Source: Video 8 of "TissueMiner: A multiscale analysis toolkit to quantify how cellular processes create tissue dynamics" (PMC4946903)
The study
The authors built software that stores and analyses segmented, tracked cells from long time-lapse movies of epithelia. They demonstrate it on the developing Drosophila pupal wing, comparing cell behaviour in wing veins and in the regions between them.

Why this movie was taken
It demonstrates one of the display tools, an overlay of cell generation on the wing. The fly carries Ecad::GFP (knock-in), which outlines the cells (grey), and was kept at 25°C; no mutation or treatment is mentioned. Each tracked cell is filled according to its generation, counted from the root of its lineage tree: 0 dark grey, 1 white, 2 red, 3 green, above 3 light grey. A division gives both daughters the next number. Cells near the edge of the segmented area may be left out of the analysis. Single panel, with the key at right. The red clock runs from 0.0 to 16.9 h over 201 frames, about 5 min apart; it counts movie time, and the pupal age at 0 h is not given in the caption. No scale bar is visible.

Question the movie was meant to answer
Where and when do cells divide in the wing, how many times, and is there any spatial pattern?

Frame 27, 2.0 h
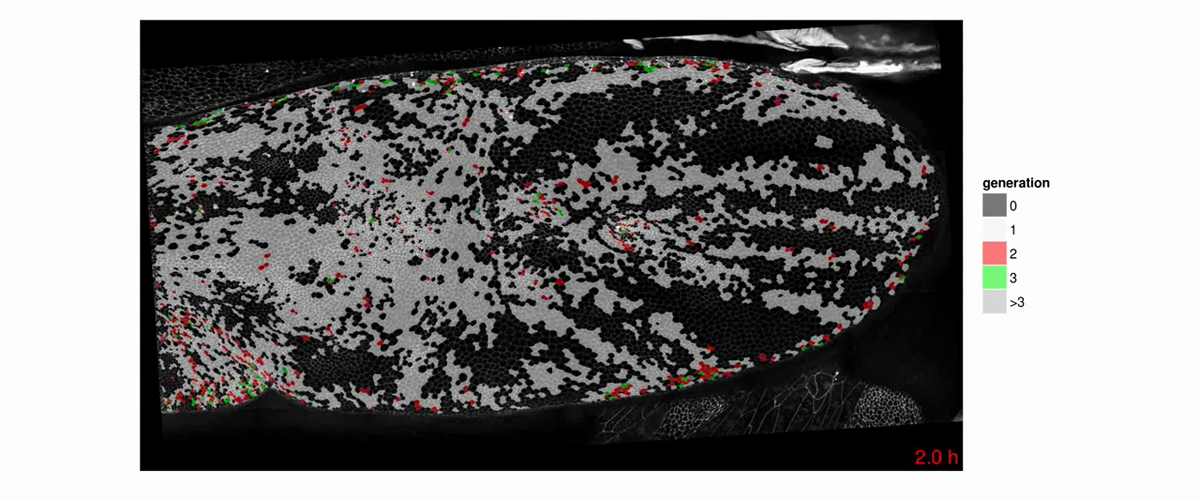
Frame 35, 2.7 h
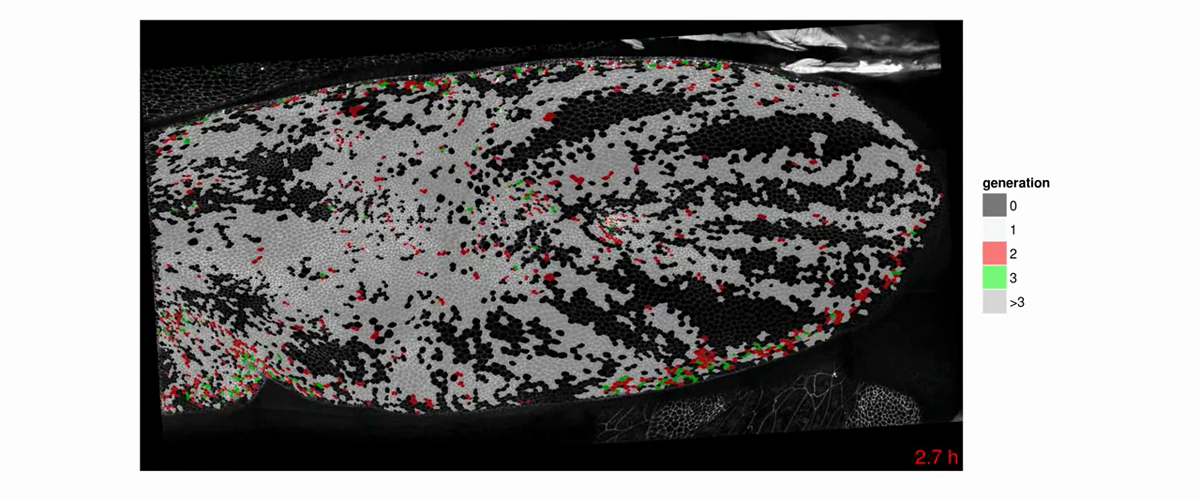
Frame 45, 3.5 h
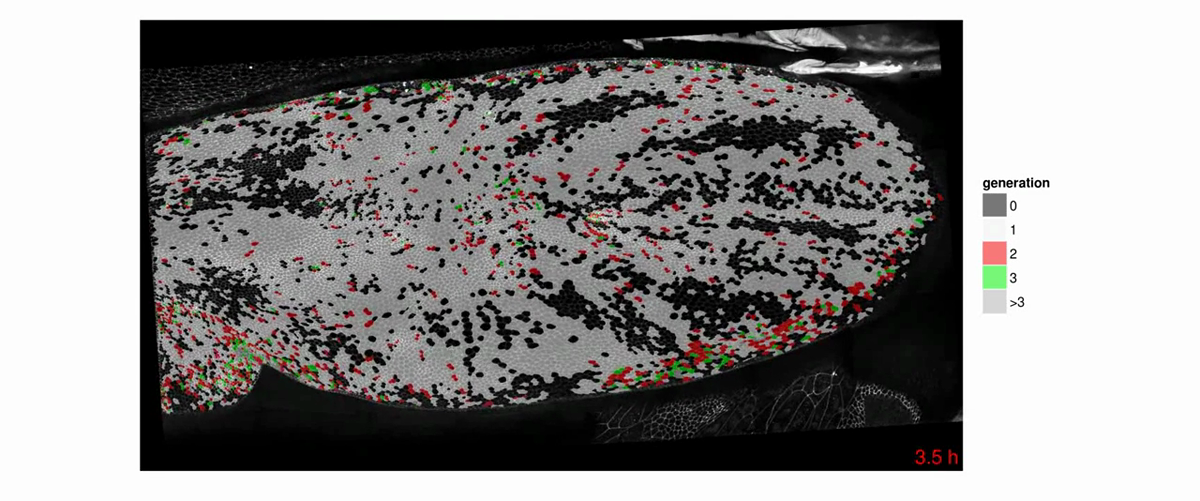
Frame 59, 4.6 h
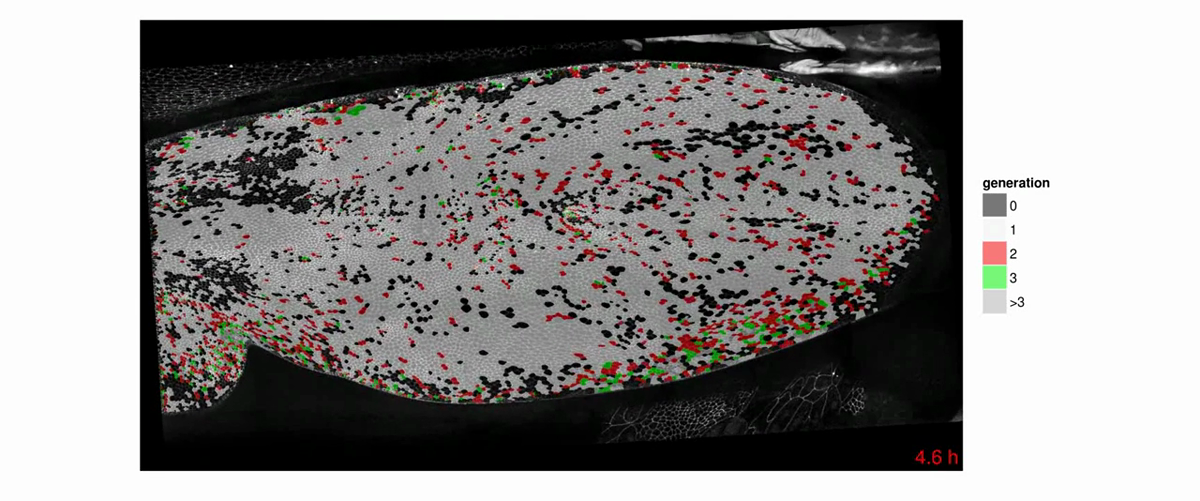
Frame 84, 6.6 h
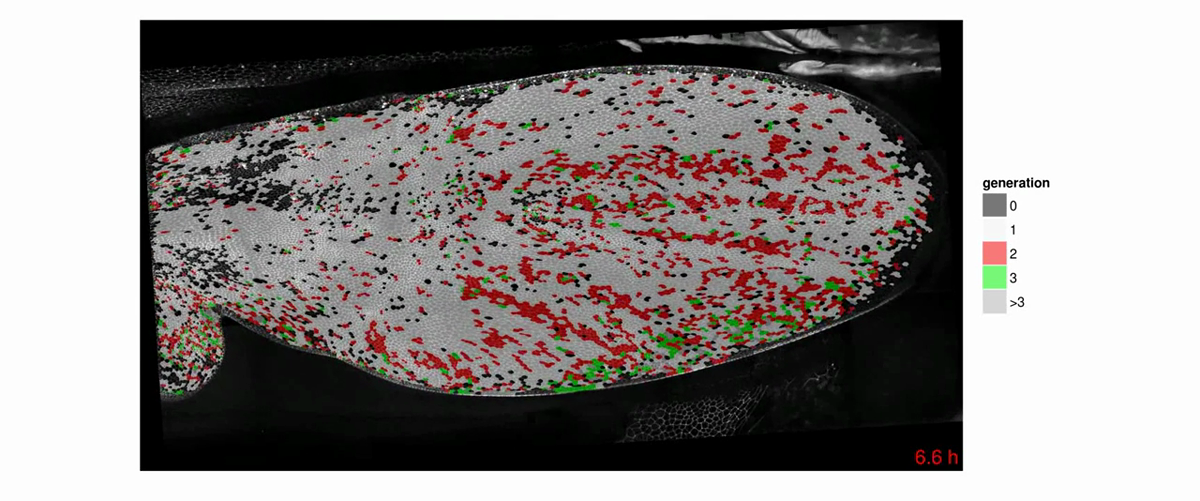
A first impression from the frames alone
An early division-timing border may become the later line of dense junctions at the blade base. Seen: at about 1.7-2.2 h a fairly straight transverse border separates the mostly generation 1 proximal sheet from the lagging distal blade. A column of scattered generation 2 and 3 calls then lies in the same region. From about 7-8 h a transverse line of bright, closely spaced Ecad::GFP junctions crosses the blade base, roughly joining the anterior and posterior indentations. On its posterior stretch it lies close to the proximal end of the second-round block. Inference: proximal tissue flow could carry the first border into the later line, so one material boundary may set mitotic timing, second-round entry and local apical constriction. The border does not follow the proximodistal course of the veins. Images alone do not prove that they are the same cells, and a tile seam could explain a straight early border.

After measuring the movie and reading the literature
Early division border briefly meets future hinge-blade line
In one fly wing, the middle part of an early border between already-divided and not-yet-divided cells lies within a few cells of where the dense hinge-blade line later forms, but the border is a passing front and misses that line elsewhere.

Limits first: this is one wing, no replicate was available, and no test of cause or chance could be run. The main test of the proposed link, whether early border and late line coincide as tissue, came out against it in 4 of 6 row bands.

The question was whether an early transverse border between divided and undivided cells becomes the later line of dense junctions at the base of the wing blade.

Both features are real. By 1.3-2 h the proximal sheet has largely divided while the neighbouring distal tissue lags. At frame 18, cell number from the cell-area movie shows the same step, 1.54 proximal against 1.13 beside the line; at frame 27 the agreement is noisier. Both depend on the same segmentation. The dense line appears around frames 84-100 and is strong from frame 134. It is the hinge-blade interface: veins end on it and the authors cut the blade region along it.

I tracked the wing by image correlation and checked it against the authors' moving stripes; near the line 93% of points remained in their stripe at frame 134. Carried back, the line lands on the early border in rows 150-240, where the steepest step is at -4 and 0 px. The paper's Fig 1E-E' back-tracks the same band, agreeing by eye.

The stronger reading fails. Elsewhere the best step lies 28-60 px distal. The border moves from about 20 px proximal of the line (frames 16-20) to 47 px distal (frame 40), so it is a passing division front. An equally large, reversed step lies 140 px more proximal. At 1.3 h the future line cells are mostly undivided. Second-round entry nears the line posteriorly but starts far distal in mid-wing, and the generation 2-3 calls do not form a clear column.

A tile overlap lies within about one cell of the border, whose position stays nearly fixed beside it until frame 28, and small hazard bumps appear near some seams in frames 24-33. The seam may sharpen or straighten the border. It does not explain the broad early difference in division rate on either side.

What survives is modest: in the middle of this wing, tissue proximal to the future interface divides before adjoining blade, with a step within two to three cells of it. The passages I read do not say so, but older BrdU studies that I could not open may, and Fig 2 and Figs 4-7 were not opened.

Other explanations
1. Tile seam makes or straightens the border (about 15% as a partial contributor, under 5% as the whole cause). FOR: a vertical overlap lies at about x 325-343; the fitted border stays 4-10 px from my assumed seam centre during frames 14-28; the apparent drift of the border through tissue is partly the tissue moving past this fixed place. In frames 24-33 the conversion hazard has narrow bumps near seams at about x 325, 345 and 516. AGAINST: in frames 4-13 the hazard differs over wide plateaus (mostly about 0.3-0.65/h proximal, 0.02-0.2/h just distal), with the drop at x 350-370 and no matching broad step at other seams. After frame 30 the border leaves the seam.

2. One material boundary sets mitotic timing, second-round entry and apical constriction (about 10%). FOR: mid-wing coincidence in 2 of 6 bands. AGAINST: 4 of 6 bands, the moving front, and second-round entry far distal of the line in mid-wing.

3. Chance alignment of two transverse features (about 20%). FOR: one wing, 2 of 6 bands, another step of similar size. AGAINST: the step at rows 200-240 is 0.43, with the maximum at the line. No formal chance test was run.

4. The generation 2-3 calls near the line are tracking error in small cells or at the seam (about 60% for that sub-claim, inference). FOR: two or three divisions within 2-3.5 h is shorter than the reported 5.25 +/- 1.5 h cycle, though cells that divided just after 0 h could be counted early. Not tested cell by cell.

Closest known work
Nearest opened: PMC4946903 (source; passages and two figures). Same wing; it back-tracks the late transverse band and plots generations, but does not overlay the two in what I saw. What is left as new is only the overlay: a local mid-wing step in first-division time next to the future interface.

PMC4574473 (Etournay 2015, passages read): hinge-blade interface, hinge contraction, hinge marked at 16 and 32 hAPF, division rates in three wild-type wing blades. No hinge-versus-blade timing comparison in the passages returned; its figures were not opened.

PMC5155522 (passages read): G2 arrest around 4-6 hAPF, then a roughly synchronous final cycle at 12-24 hAPF. It gives the timing frame, no hinge-blade border in the passages read.

Milan et al. 1996 (PMC38119) could not be opened. It, Schubiger and Palka 1987 and Garcia-Bellido 1994 are cited by the source for division timing and may already describe a hinge-blade difference. PMC7617321 was seen only as a search opening.

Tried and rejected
Watershed cell counts on the decoded images failed: counts fell after division because the cells are too small at this resolution; replaced by Video 4 areas. The first area decode, by hue, handled near-black cells wrongly, so the late area map in a check was not used. Dense optical flow was too slow; replaced by window correlation. The automatic seam-tilt search locked onto image edges; seams were read by eye plus the peaks at 2.5-3.5 degrees. No replicate wing was found among the opened movies.

